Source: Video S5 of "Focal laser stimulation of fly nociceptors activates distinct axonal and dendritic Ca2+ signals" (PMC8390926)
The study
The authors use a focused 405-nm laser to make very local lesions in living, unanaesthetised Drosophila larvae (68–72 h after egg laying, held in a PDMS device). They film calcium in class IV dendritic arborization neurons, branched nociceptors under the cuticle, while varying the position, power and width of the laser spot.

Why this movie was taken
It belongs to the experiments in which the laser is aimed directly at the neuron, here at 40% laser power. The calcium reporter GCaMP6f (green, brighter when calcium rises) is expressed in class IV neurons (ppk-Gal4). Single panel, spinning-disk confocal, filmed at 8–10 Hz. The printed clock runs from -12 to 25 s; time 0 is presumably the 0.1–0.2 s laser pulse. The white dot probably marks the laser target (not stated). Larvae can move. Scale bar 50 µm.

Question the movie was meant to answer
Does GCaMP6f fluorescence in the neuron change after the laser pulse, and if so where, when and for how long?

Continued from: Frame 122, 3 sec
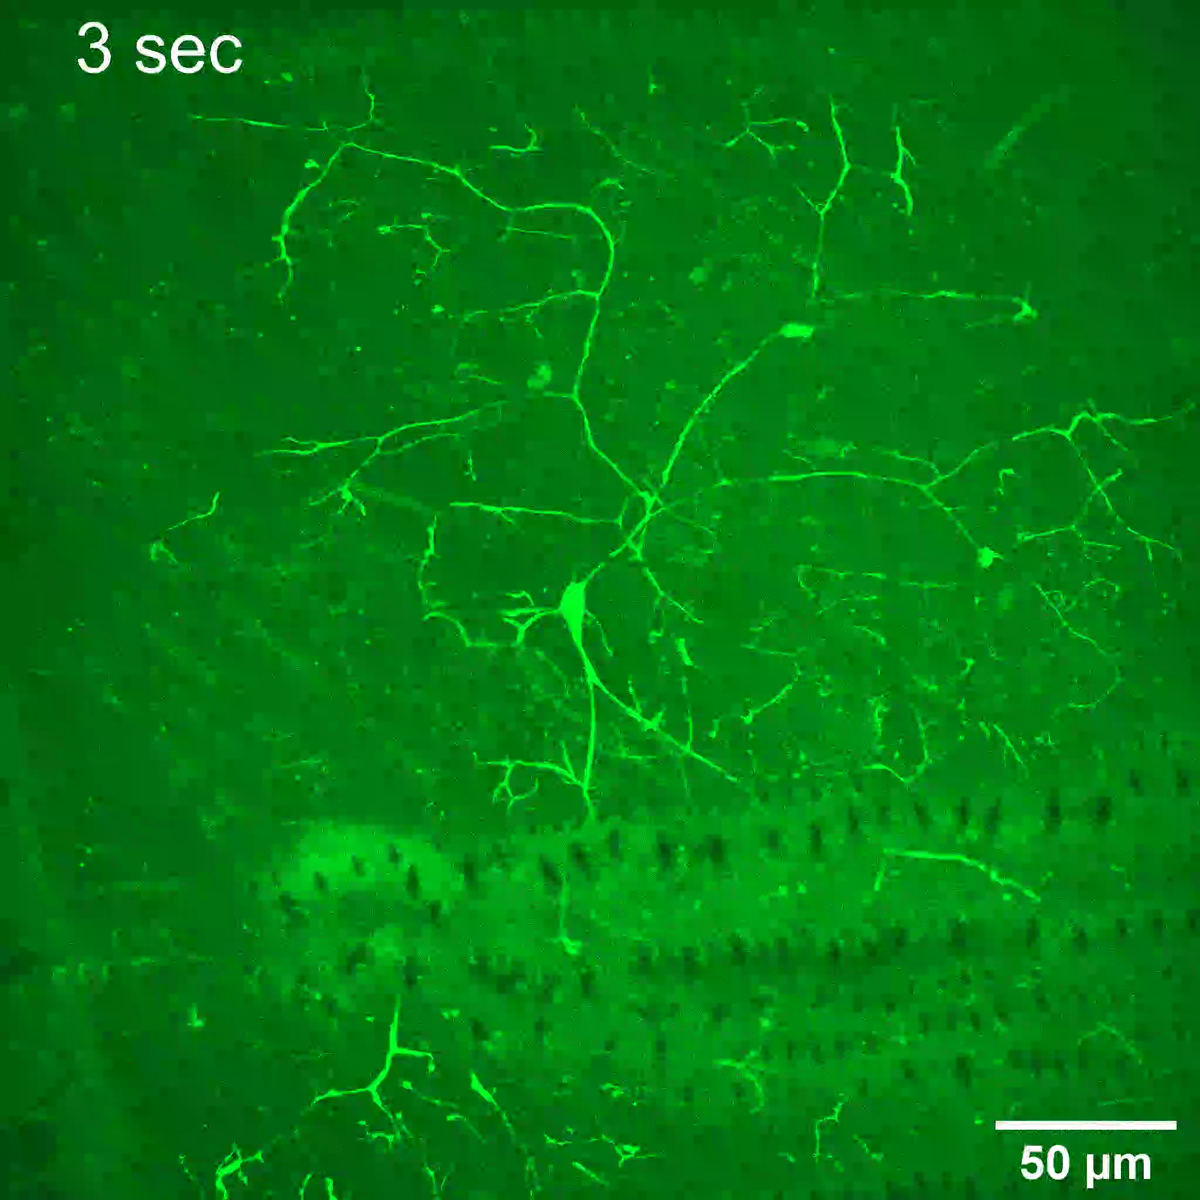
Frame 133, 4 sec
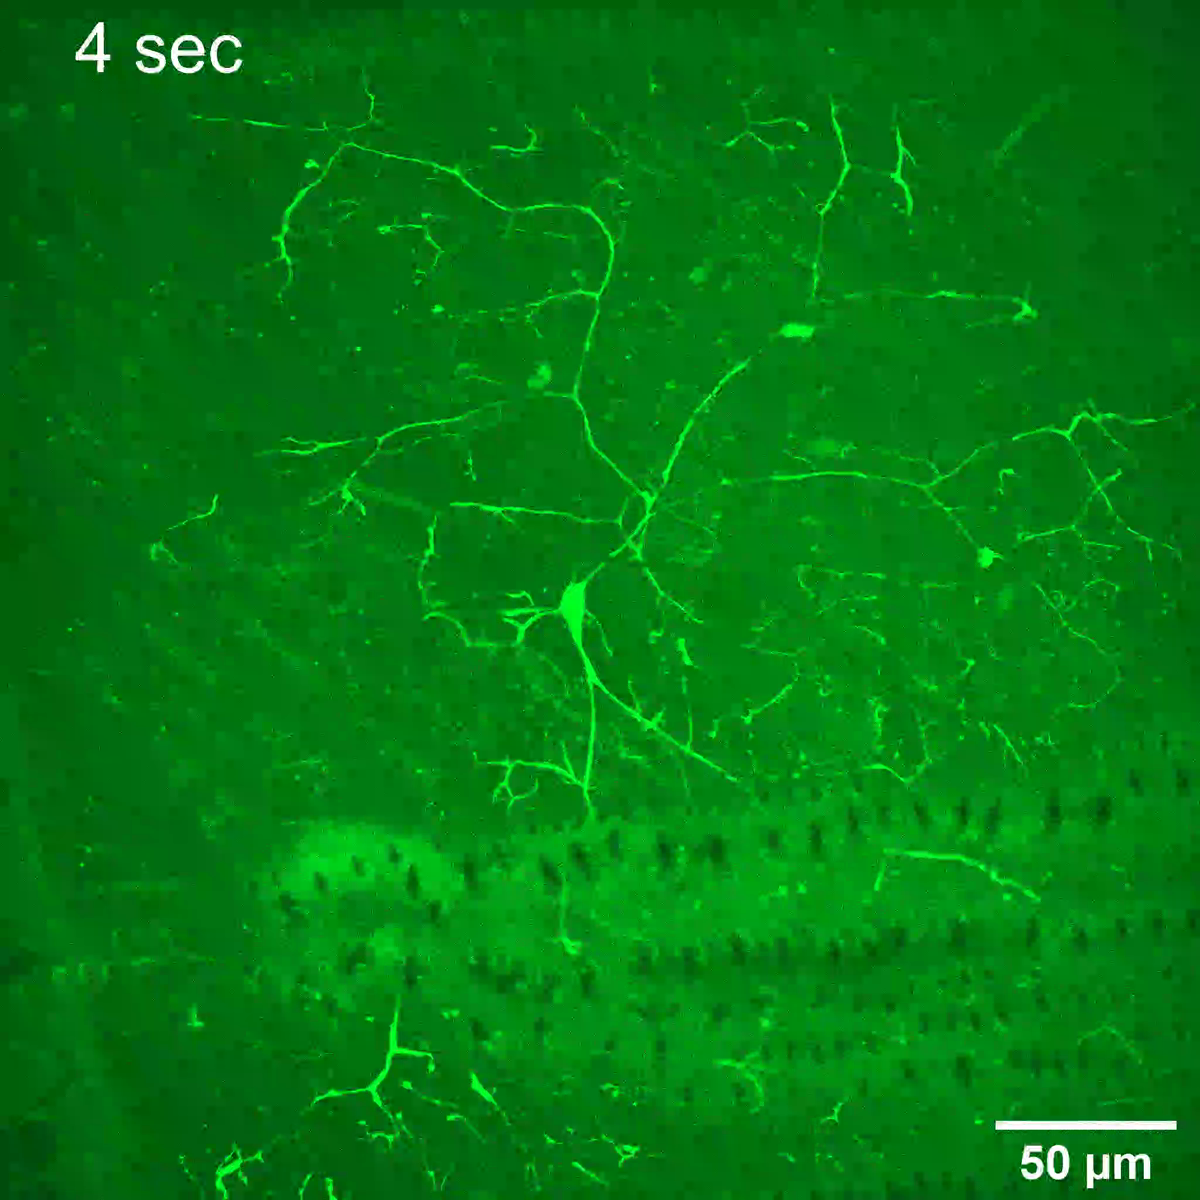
The class IV neuron shows little change in calcium over this second or so, but the interval can hardly test it. The picture is mostly carried forward by compression, so the near-steady GCaMP6f signal does not mean that recovery has slowed. Only small losses are drawn: the beginning of one long dendrite near the main branch point becomes hard to follow, and another loses about 10 µm of signal just before a bright spot nearly 100 µm from the cell body.

Both losses are in the direction of continued clearance by pumps and exchangers. The gap opens abruptly while the pieces on either side keep their place and shape, so dimming below detection, exaggerated by compression, is more likely than severing. The body wall remains still.

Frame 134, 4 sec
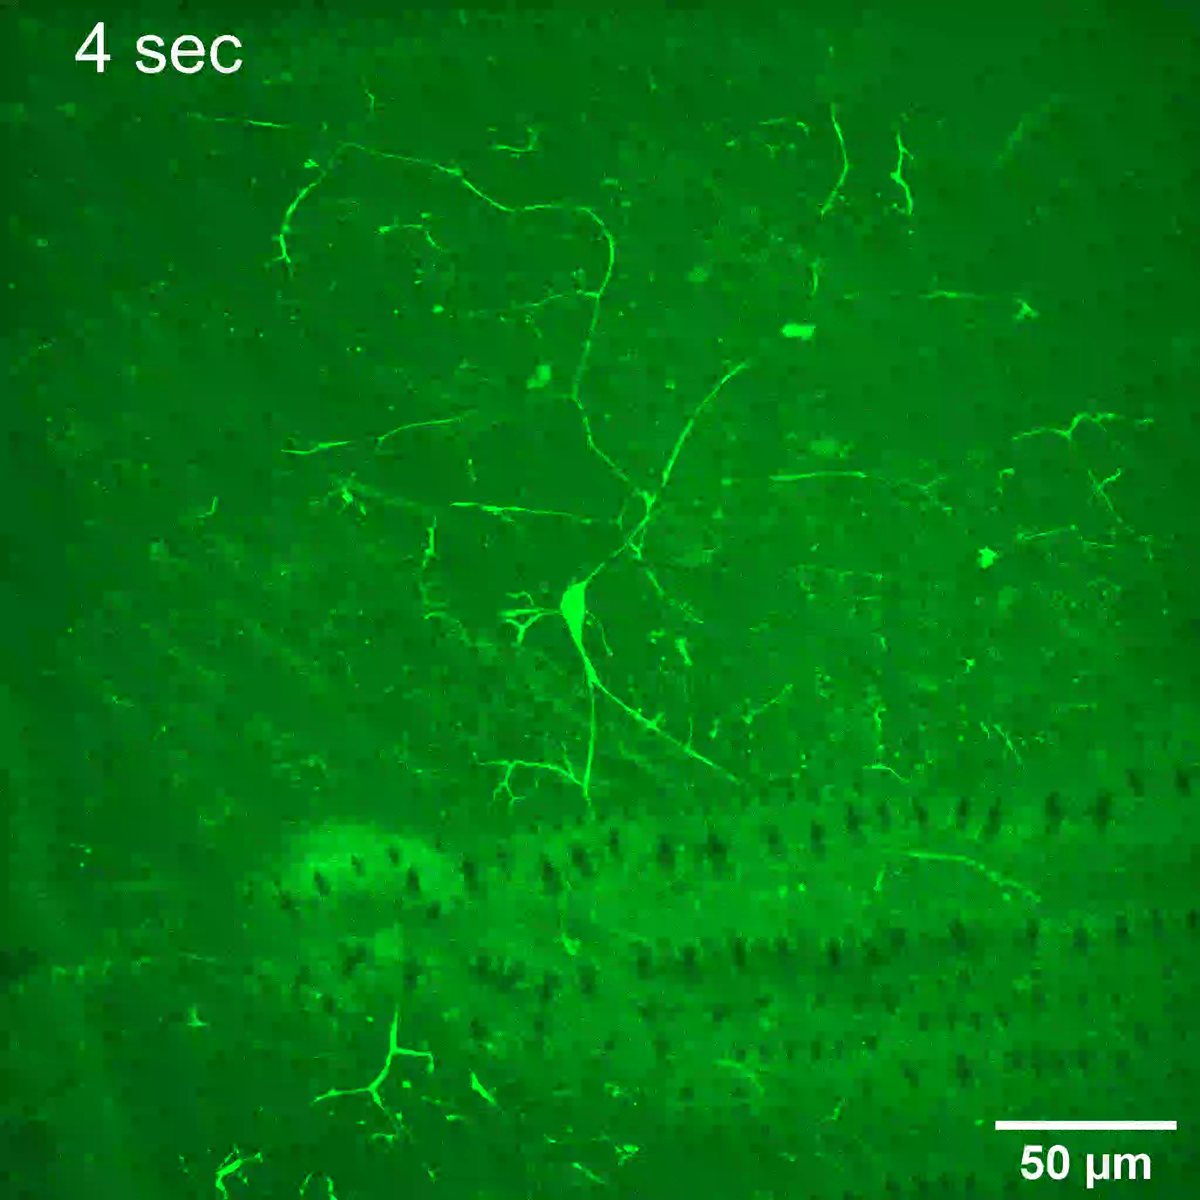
The class IV neuron has lowered its calcium further across nearly the whole arbor, to about 40% of the peak rise, some four seconds after the flash. GCaMP6f dims together in branches near and far: the long dendrite looping away from the main branch point thins along its length, and several distal forks break into segments. The compression has again redrawn the picture in one frame, so the fall, which looks sudden, is the clearance accumulated over about a second and a half.

Dimming spread over the arbor, rather than advancing along it, fits each dendrite pumping out its own calcium once firing or channel opening subsides. Branches beyond the denticle belt lag, still at nearly 60% of their rise, which suggests slower clearance, longer excitation or a separate cell there.

The cell body and the bright spot along one dendrite stay bright, but both were already saturated on the display before the pulse, so they cannot report recovery. Surviving segments keep their positions, arguing against retraction.

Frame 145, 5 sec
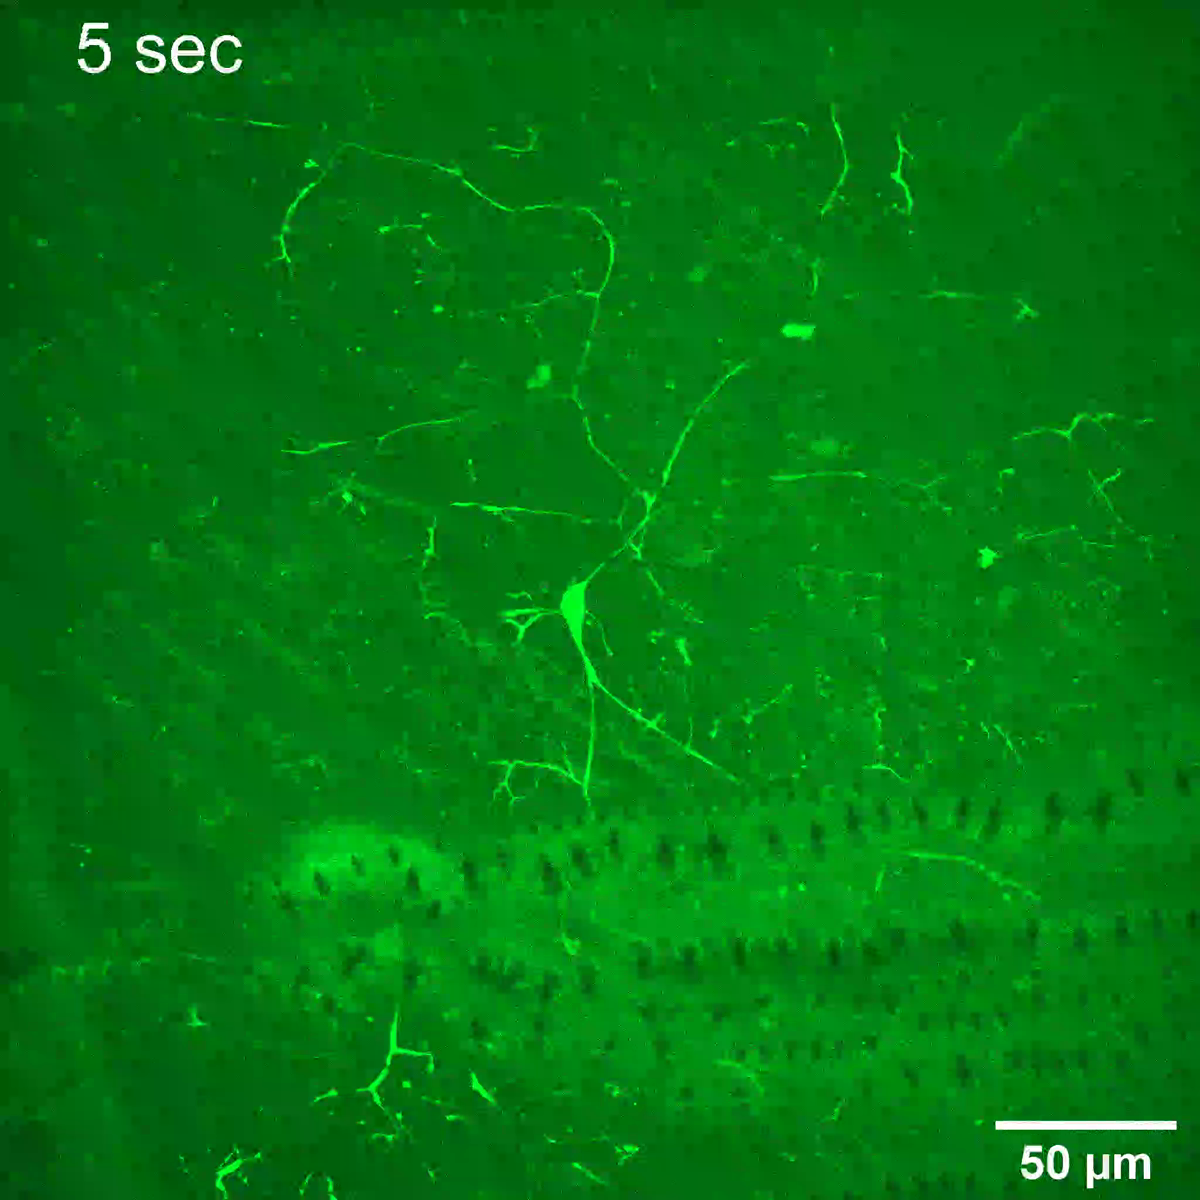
The class IV neuron's calcium cannot be followed finely over this second. GCaMP6f looks almost unchanged, and a few thin ends lose a little more signal, including a side twig near the denticle belt and one fork beyond it. The picture is again being carried forward by compression, so this near-constancy is no evidence that recovery has entered a slow tail. The small losses fit thin branches slipping below detection as pumps continue to clear them.

A faint thread still joins the bright spot to its dendrite, so that stretch has dimmed but has not been cut. The arbor and body wall hold still, with no visible retraction or beading.

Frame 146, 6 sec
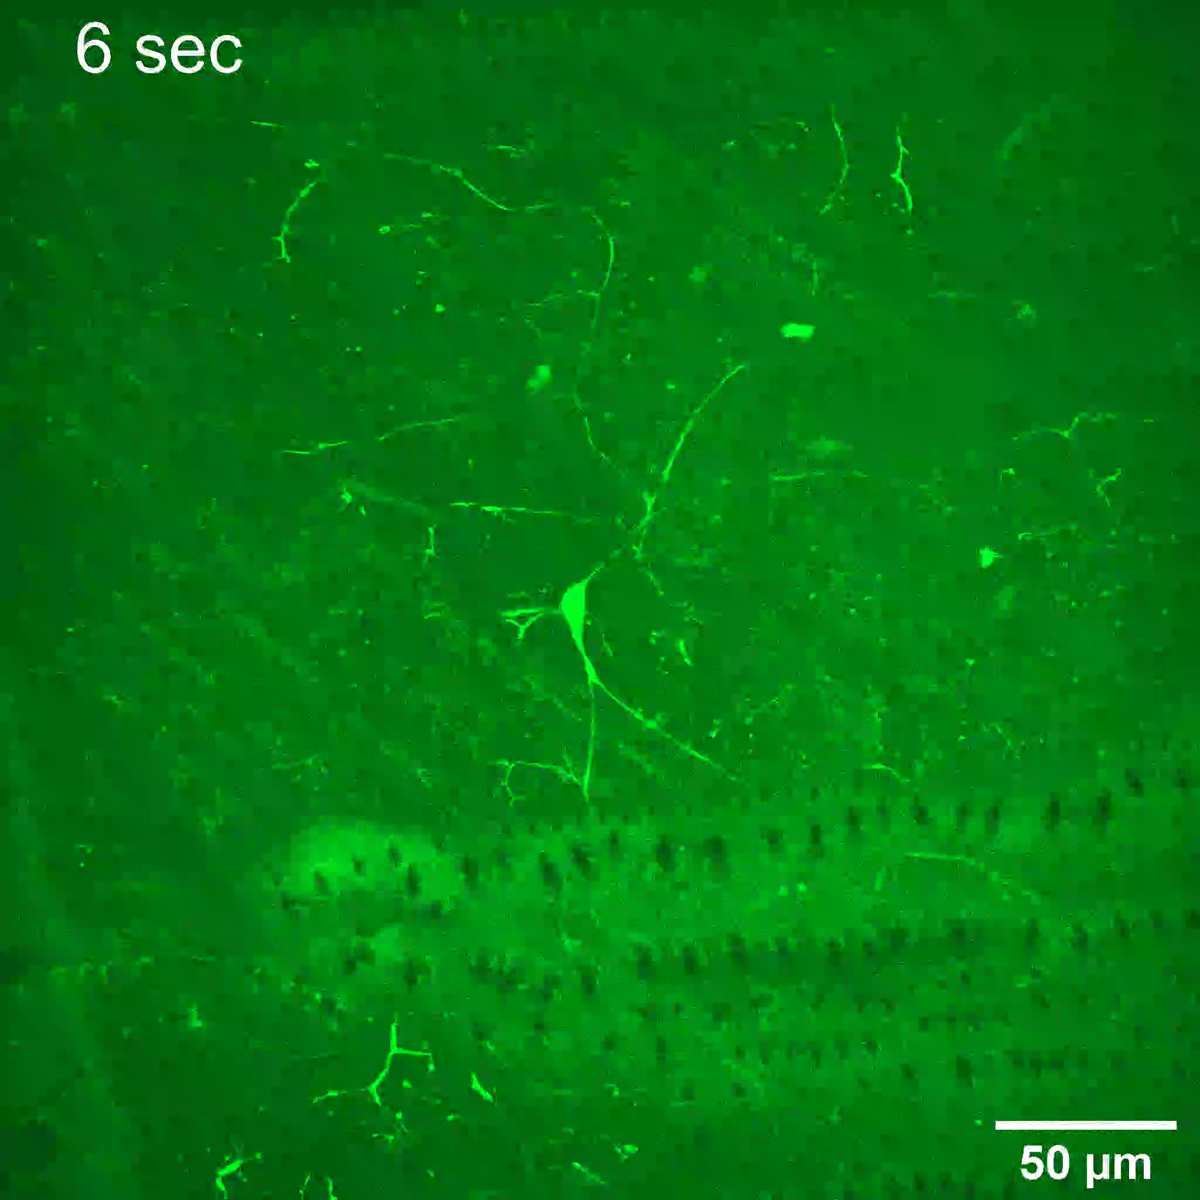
The class IV neuron has cleared most of its calcium: about a quarter of the peak rise remains in near and far dendrites, less than six seconds after the flash. GCaMP6f has faded so far that the long looping dendrite breaks into segments, distal forks shorten to fragments, and even the stretch joining the cell body to the main branch point becomes thin and interrupted. The picture has just been redrawn, so this apparent step is the fall of the last second and a half. The redrawn views together describe a smooth, roughly exponential recovery, halving by about 3.7 s after the flash, with no difference between near and far branches. That is expected when local pumps and exchangers outpace a dwindling entry; class IV dendrites excited by heat also recover exponentially in other work (PMC4786431).

The cuticle glow falls far less, which argues against dimmer illumination. Branches beyond the denticle belt still hold about 40% of their rise.

The joining stretch also looked interrupted before the rise, so its new gaps look like a return toward rest in a thin process, not delayed severing. Surviving segments and denticles stay in place, with no retraction or contraction.

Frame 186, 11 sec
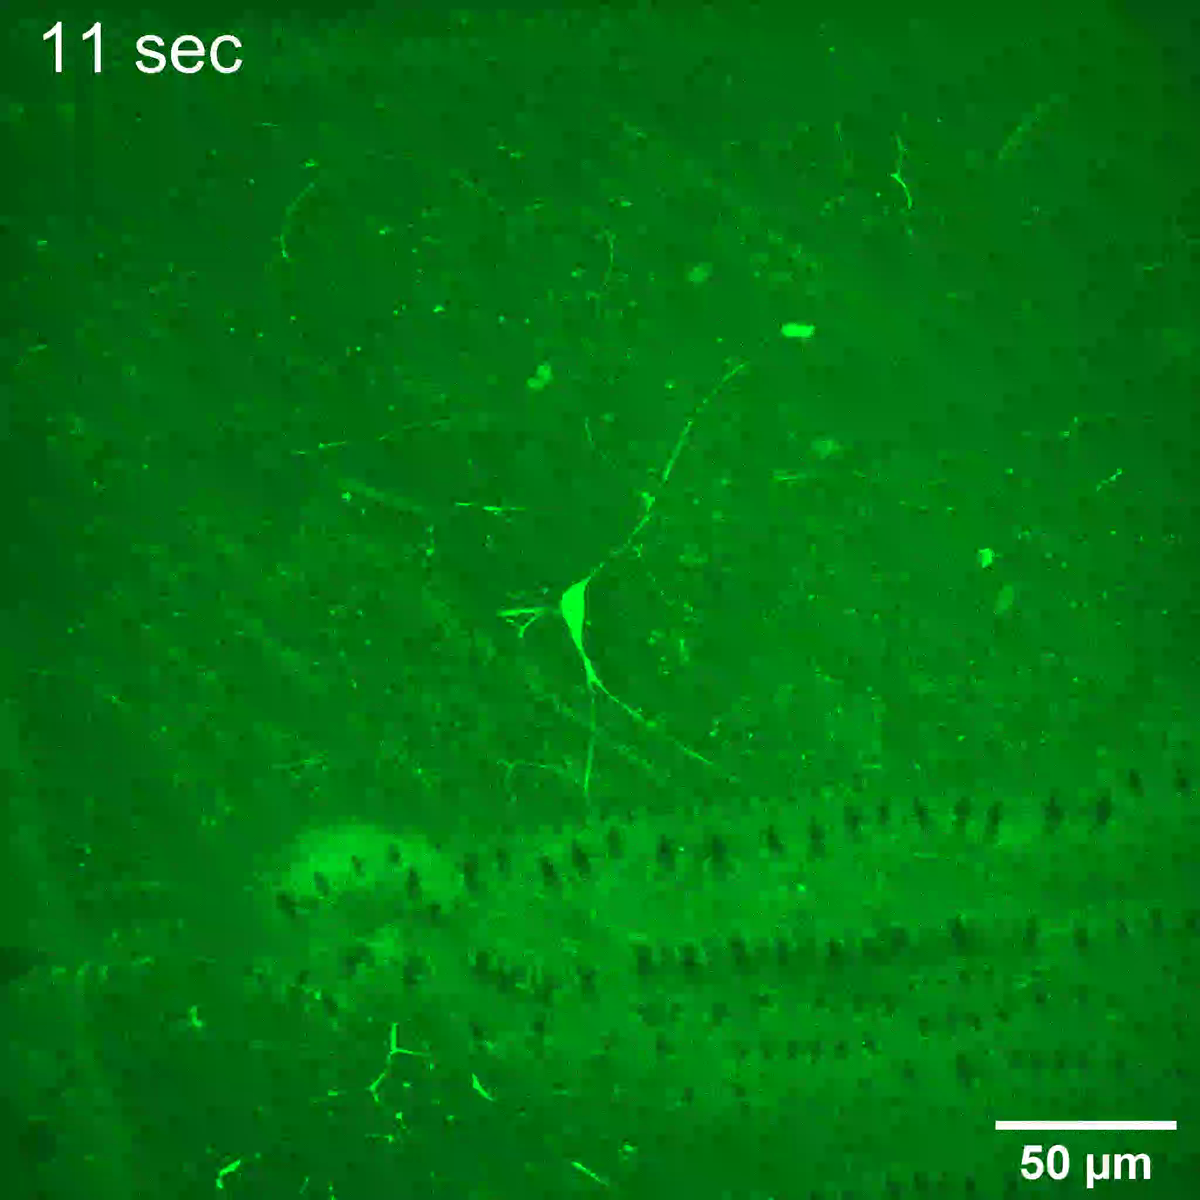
The class IV neuron is now close to its resting calcium level through its main arbor. Over five seconds, GCaMP6f fades gradually in near and far branches: the looping dendrite shrinks to faint fragments and the fine forks largely disappear. About a tenth of the peak rise is left by 8 to 9 s after the flash and about a twentieth at the end, so pumps and exchangers have probably removed most of the load. The nearly steady cuticle glow argues against lost illumination or focus.

Branches beyond the denticle belt recover more slowly, still holding roughly a sixth of their rise. Either calcium is cleared more slowly there or entry lasted longer, and the difference is one more hint that they may belong to another cell.

The cell body stays bright, but it saturated the display before the pulse as well, so its calcium cannot be judged. The stretch to the main branch point remains traceable, again arguing against severing. Recovery without a lasting rise fits transient depolarisation, or damage that quickly resealed, better than a persistent large tear. The body wall stays still.

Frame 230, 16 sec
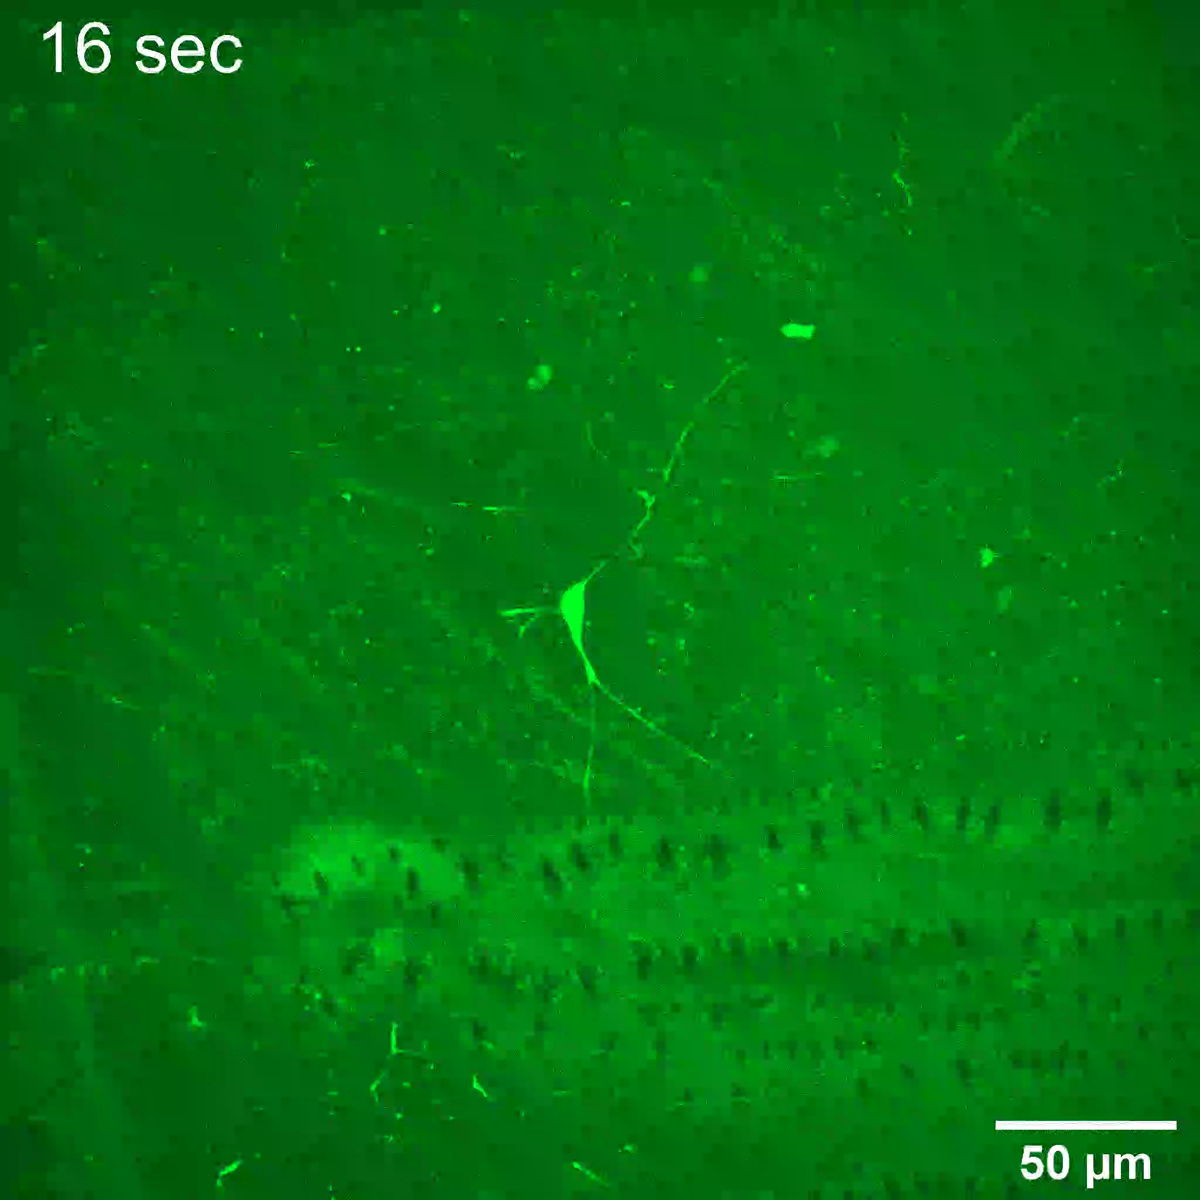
The class IV neuron finishes a slow tail of calcium recovery, with no second rise. In the main arbor only a few per cent of the rise is left to lose: the side twig near the denticle belt nearly disappears, and the long dendrite beyond the main branch point breaks into fainter segments. The larger change is beyond the denticle belt, where branches still held about a sixth of their rise and now approach rest. Pumps and exchangers are probably removing the last of the load there several seconds after the main arbor has settled.

A short gap interrupts the stretch between the cell body and main branch point, and the part nearest that point looks kinked. A similarly faint, bent link was there before the pulse, so dimming and compression are likelier than local beading or severing, though minor damage cannot be excluded.

The body wall stays still. The calcium recovery does not prove the neuron is uninjured: in other work, dendrites cut off by laser still leave degenerating debris hours later (PMC11379402), far beyond this recording.

